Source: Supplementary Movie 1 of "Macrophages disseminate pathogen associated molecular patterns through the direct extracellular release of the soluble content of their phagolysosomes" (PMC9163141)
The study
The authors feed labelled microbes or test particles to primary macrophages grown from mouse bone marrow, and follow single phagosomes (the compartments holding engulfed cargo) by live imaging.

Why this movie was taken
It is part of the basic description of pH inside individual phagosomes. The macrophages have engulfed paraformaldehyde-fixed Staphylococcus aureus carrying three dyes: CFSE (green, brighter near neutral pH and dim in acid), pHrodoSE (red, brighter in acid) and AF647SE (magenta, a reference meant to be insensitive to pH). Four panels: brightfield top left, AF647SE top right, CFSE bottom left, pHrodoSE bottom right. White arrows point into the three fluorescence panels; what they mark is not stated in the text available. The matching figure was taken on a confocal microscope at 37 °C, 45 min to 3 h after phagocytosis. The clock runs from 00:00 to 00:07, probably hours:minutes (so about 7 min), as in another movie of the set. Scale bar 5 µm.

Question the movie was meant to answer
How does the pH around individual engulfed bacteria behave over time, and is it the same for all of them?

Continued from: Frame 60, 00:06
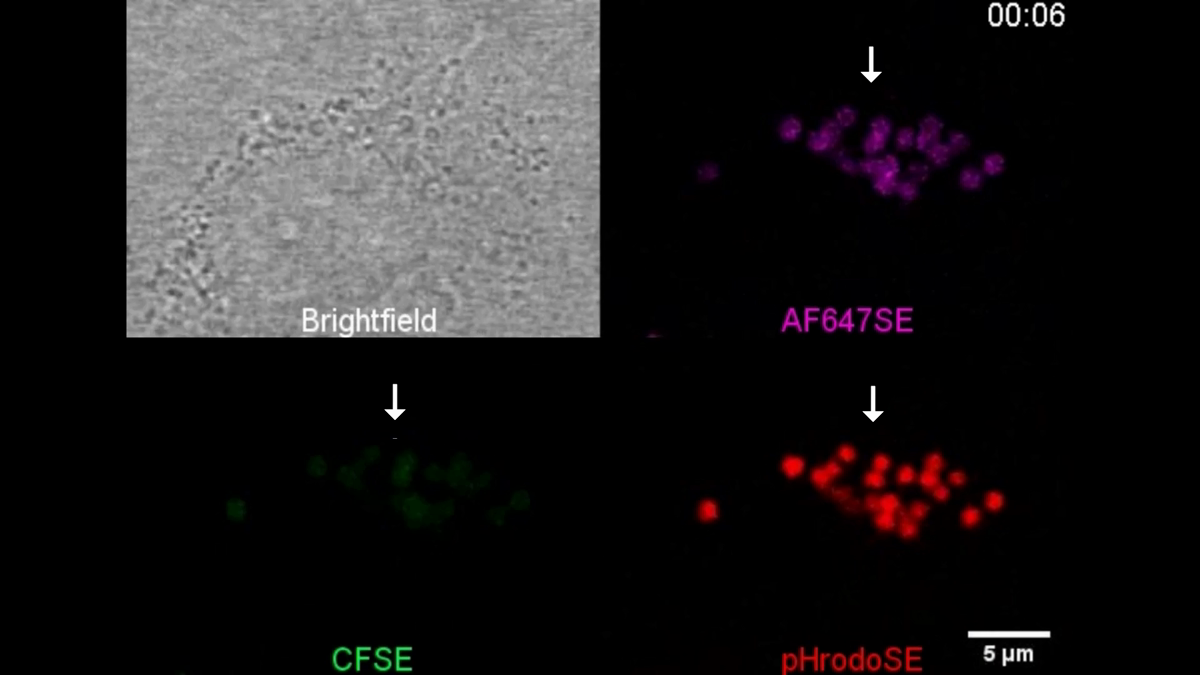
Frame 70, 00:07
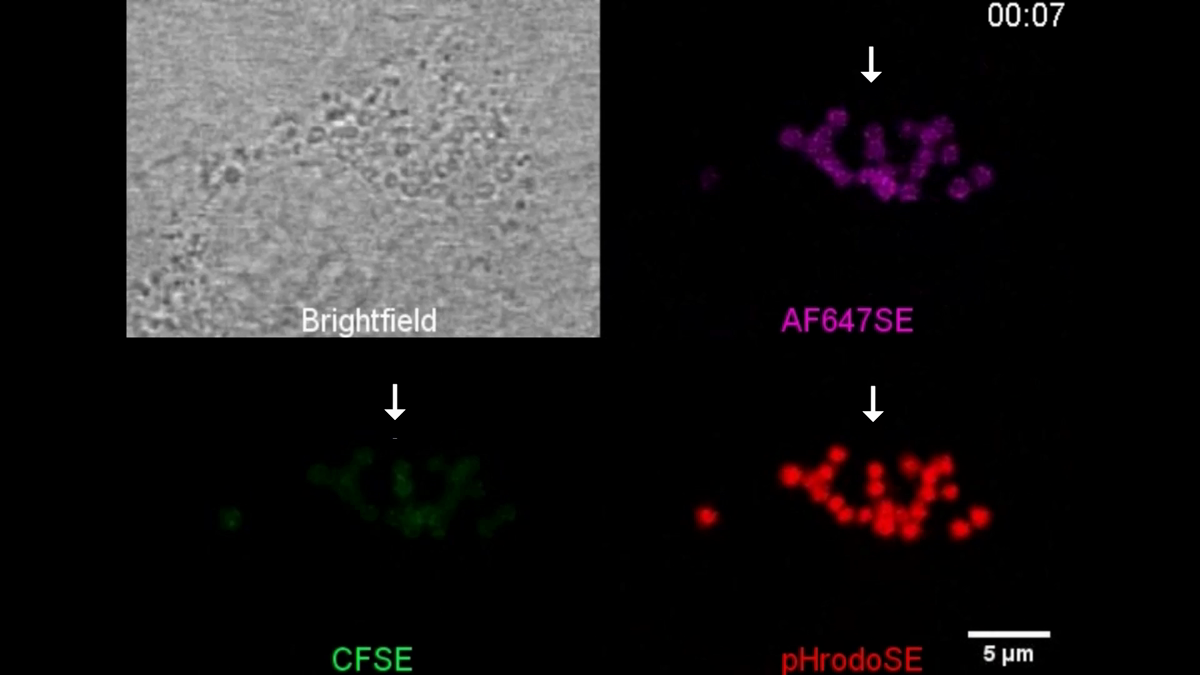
The arrowed phagosome stays acidic for a third successive clock reading, so its acid loss at 00:04 now looks like a single brief episode that the compartment recovered from. Its column of cocci keeps strong pHrodoSE and faint CFSE, although CFSE there is perhaps a little clearer than in some neighbours. That is too slight to show a residual pH difference. The column also stays together as nearby cocci move away and leave gaps on both sides, which supports a shared or tethered compartment but does not prove it.

The lower cocci of the small cluster brighten again in both pHrodoSE and AF647SE, with no opposing CFSE change. This repeats their return at 00:03 and strengthens the focus explanation, as does the newly sharp set of rounded bodies in brightfield. The distant pair moves about 1 µm while the outermost coccus moves less than half that, so local transport or jostling continues.

Over these minutes, most phagosomes hold acid, probably by balancing V-ATPase pumping against leak, while one transiently failed. One episode cannot establish its cause or how common it is.

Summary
This macrophage holds about twenty fixed *S. aureus* in acidic phagosomes. Known biology suggests that each phagosome keeps its pH by balancing V-ATPase proton pumping against leak. From 00:00 to 00:03, every coccus in focus combines strong pHrodoSE with faint CFSE. Meanwhile the cell shuffles its cargo: outlying cocci move by different amounts, probably carried by microtubule motors or jostled by other organelles, on top of some common drift.

At 00:04, two adjoining cocci beneath the arrows brighten about sixfold in CFSE, so their compartment probably lost much of its acid. By 00:05 their CFSE is faint again, and it remains so at 00:06 and 00:07. Their pHrodoSE dims and recovers as this picture predicts, but AF647SE follows it closely, so pHrodoSE adds little. A transient leak, a brief opening to more neutral fluid, fusion with a less acidic compartment or a pause in pumping would fit; this movie cannot choose between them. Other cocci sometimes dim in pHrodoSE (00:02, 00:06) and return (00:03, 00:07) without opposing CFSE changes, which fits focus shifts.

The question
Partly answered. pH is not the same or equally steady around all the bacteria: most appear to stay acidic, while one phagosome or small cluster alkalinises and recovers. The key comparison is 00:03, 00:04 and 00:05, with 00:06 and 00:07 showing that the recovery lasted. The CFSE rise came as the reference dye dimmed, which argues against focus alone, although bacteria exchanging places out of plane is not fully excluded. In the companion movie of fixed yeast, CFSE on one target also flares about fivefold at a single clock reading, again with little change in pHrodoSE, so the event is not peculiar to this cell or cargo.

The bright CFSE appears at only one clock reading, so the flare lasted less than about two minutes and briefer events may be missed. Without calibration it shows a large pH rise, not the pH reached. Near-saturated pHrodoSE and faint CFSE also hide small differences, and one cell cannot show how common such episodes are.

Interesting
1. The two switching cocci change together and stay about 1 µm apart to 00:07 as neighbours move away. They may share one phagosome. Moderately confident; label the phagosome membrane and a fluid-phase tracer, then bleach part of the lumen and test for exchange.

2. Acid is lost and regained within about two clock minutes. Companion movies make a brief opening of the compartment a serious candidate: bead phagosomes abruptly lose soluble peptides as pHrodoSE dims, and the product of a membrane-impermeable substrate flashes at a target more than once. The paper's movie legends treat these as release of phagosome contents. Fairly confident of the recovery, unsure of the cause here; image every few seconds with an impermeable dye in the medium and a lumenal dextran, add galectin-3 or ESCRT reporters for damage, and add bafilomycin during the flare to test pumping. Varying the laser dose would test whether light damage triggers it.

3. The outermost coccus keeps strong pHrodoSE although its AF647SE is always low and fluctuates: nearly gone at 00:03, partly back at 00:04, low at 00:05, clearer at 00:06 and low again at 00:07. Repeated recovery argues against bleaching or digestion as the main cause and favours a low reference load plus a focus offset between channels. Confident of the mismatch, less of its cause; take z-stacks and image labelled bacteria in fixed-pH buffers.

